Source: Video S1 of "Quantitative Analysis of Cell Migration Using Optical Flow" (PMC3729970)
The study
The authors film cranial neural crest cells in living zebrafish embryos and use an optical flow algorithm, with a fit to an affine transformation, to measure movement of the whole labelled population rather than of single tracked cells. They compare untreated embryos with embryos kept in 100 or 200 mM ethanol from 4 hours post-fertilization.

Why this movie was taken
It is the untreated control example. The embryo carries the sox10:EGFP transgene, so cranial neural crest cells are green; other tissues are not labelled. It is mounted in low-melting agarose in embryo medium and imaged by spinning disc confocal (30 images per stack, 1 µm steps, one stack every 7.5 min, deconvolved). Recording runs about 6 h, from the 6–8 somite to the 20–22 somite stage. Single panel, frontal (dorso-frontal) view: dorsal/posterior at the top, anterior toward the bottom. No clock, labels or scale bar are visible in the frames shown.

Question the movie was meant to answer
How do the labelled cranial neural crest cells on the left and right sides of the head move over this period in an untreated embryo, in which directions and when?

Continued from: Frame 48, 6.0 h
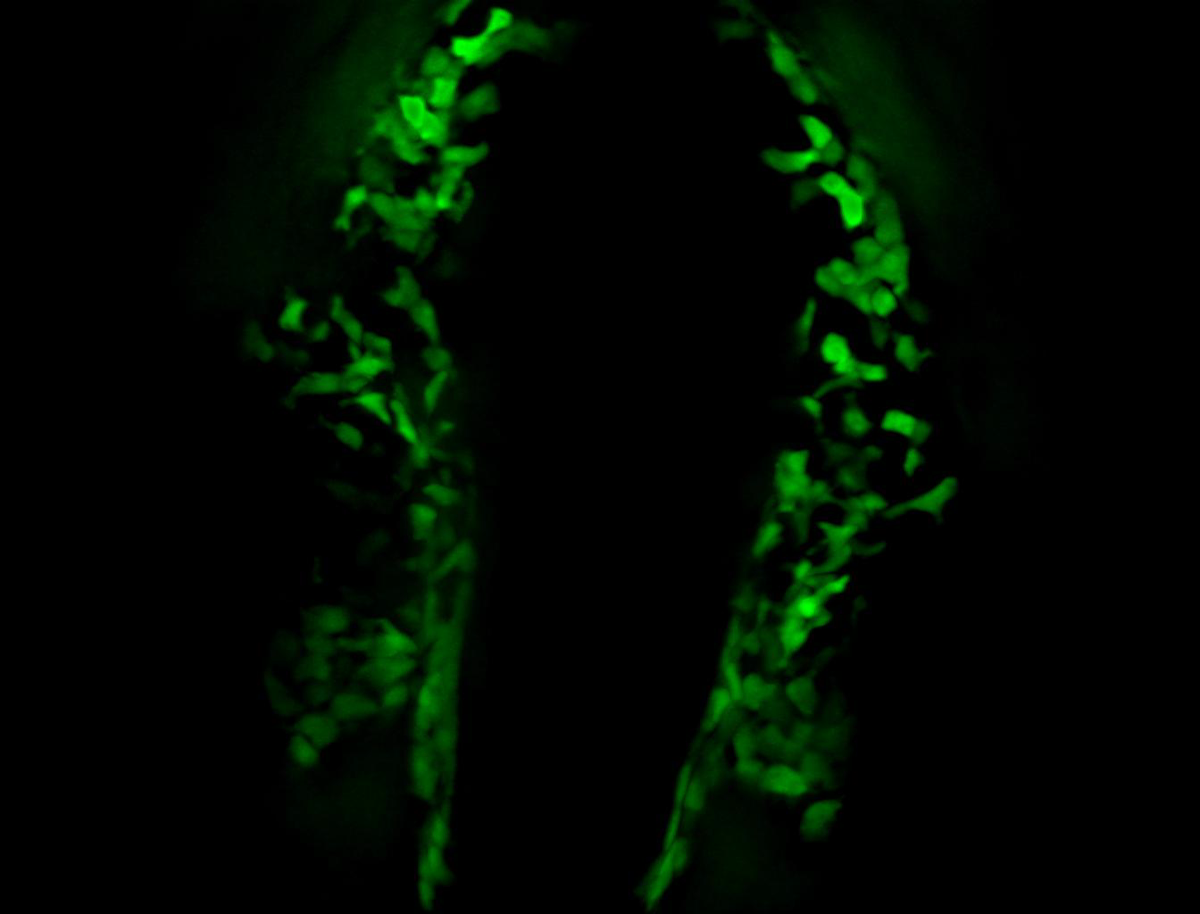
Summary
Cranial neural crest cells migrate as loose streams, apparently channelled by the unlabelled organs they pass. At 0 h they flank the presumed brain. By 0.8 h a medial branch on each side is threading forward between brain and presumed eye, while the lateral lobe behind the eye loosens. By 1.7 h the medial streams have made about four fifths of the forward advance seen in the movie and are spreading around the front of the eye toward isolated lateral cells. From 1.9 h the corridor is intermittently emptied and refilled from behind, while the front mainly fills in; on the left, a spindle-shaped cell also follows the eye's outer edge. The lobes creep forward slowly until about 4 h. Meanwhile dim cells close in over the posterior midline (2.6 h), and dense clusters form beside the brain. From 4 h these clusters shift outward more than forward, releasing only single cells toward the eye. Cells meet, stretch and separate repeatedly, consistent with coordination through brief contacts. From 4.6 h the front resolves into thin files along the brain edge and rounder lateral cells, and it dims relative to the posterior clusters. Some apparent arrivals and losses probably reflect cells entering or leaving the imaged volume.

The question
The movie answers this largely. On both sides, the dominant movement is posterior to anterior along the brain edge. Trackable cells move forward at roughly two to five cell lengths per hour from 0 to 1.4 h, about one to one and a half between 2 and 4 h, and close to zero after 4.6 h. Lateral spreading around the presumed eye follows the first advance (1.4–2.4 h). A second lateral movement carries the posterior clusters away from the midline from 4 to 6 h, more on the right. Early midline cells move laterally into both bands. The right stream leads at first. The left tip reaches the field edge by about 4.6 h, so only the near-stillness of cells behind it, not the tip itself, shows that the front has settled. At 0.8–1.1 h the tips outrun the cells that can be followed, so tip position overstates crawling. Depth changes, embryo shifts and unlabelled landmarks prevent complete cell paths.

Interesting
1. The posterior clusters may be a second crest population rather than late supply for the corridor. They gather when and where a later group destined for the outer eye is known to cluster [PMC7323998], and mostly do not advance, though single cells leave them. I am confident of the stalling and outward shift, less of the identity; a widening brain could also carry them outward. Photoconverting the clusters at 4 h and tracking them in 3D, with a membrane label for the brain, would test this.

2. Crest cells line rounded unlabelled spaces behind the eye and curve around them. Mesoderm or placode could be steering them; the spaces are clear, but their identity is a guess. Labelling all membranes and using tissue markers, then ablating the tissue inside, would test guidance.

3. In front of the eye, one population splits into slender files along the brain and rounder cells lateral to them, clearest at 6.0 h, while both grow dimmer than the posterior crest. This could reflect different substrates, early fate differences or loss of sox10 expression, or for the dimming simply greater depth. I am confident of the shapes and relative dimming, not of fate. Lineage tracing with fate markers, and photoconverting the reporter to see whether new protein is made, would separate these explanations.

